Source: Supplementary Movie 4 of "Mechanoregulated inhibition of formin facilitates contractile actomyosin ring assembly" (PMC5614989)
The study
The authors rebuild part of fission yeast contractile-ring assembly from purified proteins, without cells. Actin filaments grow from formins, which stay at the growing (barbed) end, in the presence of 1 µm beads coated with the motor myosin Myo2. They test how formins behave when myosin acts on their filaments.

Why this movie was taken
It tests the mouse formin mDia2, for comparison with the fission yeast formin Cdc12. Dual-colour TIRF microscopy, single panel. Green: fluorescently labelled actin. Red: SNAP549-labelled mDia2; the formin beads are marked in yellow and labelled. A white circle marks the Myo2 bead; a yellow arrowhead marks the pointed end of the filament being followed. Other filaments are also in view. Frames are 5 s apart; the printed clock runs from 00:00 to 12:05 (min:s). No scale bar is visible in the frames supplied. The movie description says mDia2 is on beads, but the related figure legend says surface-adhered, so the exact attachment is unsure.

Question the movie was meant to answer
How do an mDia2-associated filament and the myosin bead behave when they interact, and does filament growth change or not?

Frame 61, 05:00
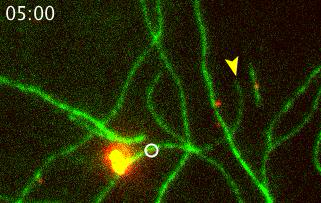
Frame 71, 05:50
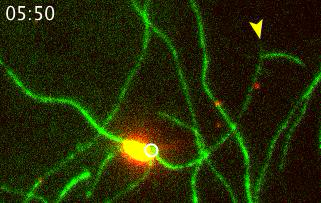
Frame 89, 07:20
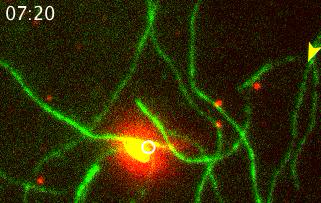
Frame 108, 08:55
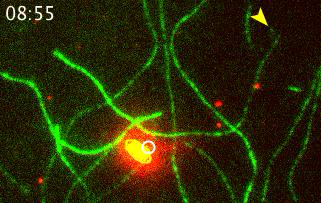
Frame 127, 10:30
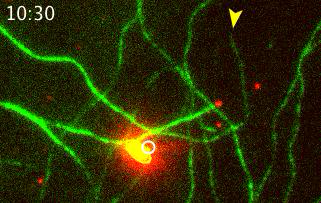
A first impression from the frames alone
An isolated surface mDia2 spot may hold the followed filament by its side. From about 05:50 to 09:40 the old part of the filament lies over or very close to the same fixed mDia2 spot in nearly every sampled frame, while its pointed end swings widely. It has moved off the spot by 10:20. Between about 06:50 and 09:15 the path from spot to pointed end looks roughly constant by eye, although the filament keeps growing at its other end. A freely wandering filament should leave the spot more often. mDia2, unlike formins that act only at ends, is known from other work to bind filament sides and bundle them. Side binding is therefore a plausible guess. If real, mDia2 here would be both an elongator and a brake, which the notes do not consider.

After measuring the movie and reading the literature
Formin spots fence filaments in, not grip them
The followed actin filament is not held by the red formin spot: it swings away and comes back 12 times without once being seen on the far side, as if the spot were a post, although in the paper's yeast-formin movie filaments do pass over similar spots.

The question was whether a fixed mDia2 spot holds the old part of the followed filament by its side. At full frame rate it does not look that way. A comparison with the paper's Cdc12 movie goes against the simplest alternative, that any formin spot is a wall: there filaments pass spots readily (24 visits, 30 passages). What follows applies only to two filaments and three spots here.

I traced the filament in all 47 frames from 05:50 to 09:40. It lies within 2.5 px of the spot in 18 and more than 4 px away in 22, leaving and returning between 5-s frames. Part of the apparent contact is colour bleed. Places elsewhere along the filament are occupied as often, which meets the first reader's own refutation test. The steady spot-to-tip length is not evidence either: a length that does not involve the spot levels off too, and it stays about 60 px after the filament has left.

What remains is one-sidedness. In frames 61-135 the filament visits the far spot 12 times and is never found beyond it. A thicker neighbour visits a second spot 9 times and a third spot 6 times, staying on opposite sides of the two: 27 visits, no passage. Positions of the followed filament pile up at the spot's row, and the neighbour fluctuates least between its two spots. The followed filament also stays on one side of the third spot in 27 of 27 frames.

How unusual is this? Matched for contact frames, 1.3%, 0% and 25% of virtual points are as one-sided as the three spots. Counted by visits, the contrast is weaker: 19-31% of virtual points visited at least three times also have no passage. Chance therefore stays a serious rival.

My best account, at even odds, is mechanical: methylcellulose keeps filaments near the glass, and these spots are tall enough to act as posts. The one-sidedness is seen; height, aggregation and any role of mDia2 are untested. In the Cdc12 movie the filament is fixed at both ends and buckles as it grows, so it may be pushed over, but spot size or formin type could equally explain the difference.

The paper's figures of these experiments, 2, 3 and 5, and the text and supplements searched do not mention this. The nearest opened work, mDia1 sliding on filament sides, concerns mobile molecules.

Conclusion: the nearness is real but intermittent; the grip is not supported; a one-sided obstacle is plausible, unproven and of modest interest, mainly as a caution for such assays.

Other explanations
1. Stable mDia2 side-grip (first reader). For: steadier stretches in frames 92-96 and 105-110; flat spot-to-tip length. Against: 22/47 frames >4 px away; 9 visits each ended by leaving (71-117); no excess dwell; pinch elsewhere in 92-119; flat length persists after release. 0.03.
2. Chance: the filaments' ranges simply end at the spots. For: 19-31% of virtual points with >=3 visits show no passage; low spot 25%; only two filaments; Movie 3. Against: far 1.3%, mid 0% when matched for contact frames; three spots together. 0.27.
3. Brief weak stickiness or transient side-binding as main cause. For: steadier stretches; formins can sit on filament sides. Against: does not by itself predict 0 of 27 passages. 0.12.
4. Invisible anchor or crossing filaments setting the range. For: lowest MAD at row 62 in 92-119. Against: SD minimum near row 82 and edge at row 86. 0.08.
5. Artefact. Red bleed into green (empty spot about 50, ring about 15) makes stills look like contact. Bleed-free fits and 1.5 px spot shifts (at most 2 wrong-side frames) leave the one-sidedness.

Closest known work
Nearest opened: PMC4660045. Same: formin on the side of an actin filament (mDia1 sliding; DAAM1 cited). Differs: mobile mDia1 displaced by capping protein, no fixed spots limiting a filament. Left as new: only the description that stray fixed formin spots bound filament motion from one side in this movie.
PMC9816646 (opened): mDia1 FH2 encircling the filament body by EM; no mechanics.
PMC5969902 (opened): anchored mDia1/mDia2 under tension; passages read concern barbed ends.
PMC2229861 (opened in part): mDia2 and filament convergence in cells; no surface spots.
PMC2443286 (opening only): methylcellulose changes F-actin solutions. PMC8879693 (opening only): filaments constrained by neighbouring filaments.
Obstacles confining a semiflexible filament are textbook physics (established knowledge). mDia2 side-binding in vitro is recalled, not found in an opened paper.

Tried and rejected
A check spot coordinates were wrong in y and not used; corrected in a check. Traces in frames 125, 131, 133, 134 failed and were left out. Thick-filament traces before frame 46 jump to another filament; only 46-118 counted. Row-wise SD replaced by normals to the mean path. Yellow colour rejected as a contact marker (bleed). Frame-to-frame difference steady at about 16-20, no repeated or spliced frames; red brighter from about frame 89 without moving the spots. The first virtual-point test with <=1 frame beyond 2 px found right-edge points at other rows with 14-25 contacts, so an edge alone is not rare. Movie 3: side flips near the NEM bead ignored; the automatic count was checked by eye for three spots only, and some passages happen without a near frame. Traces of the followed filament at the low spot sit 1-2 px from it in many frames, so contact there is not separable from overlap.

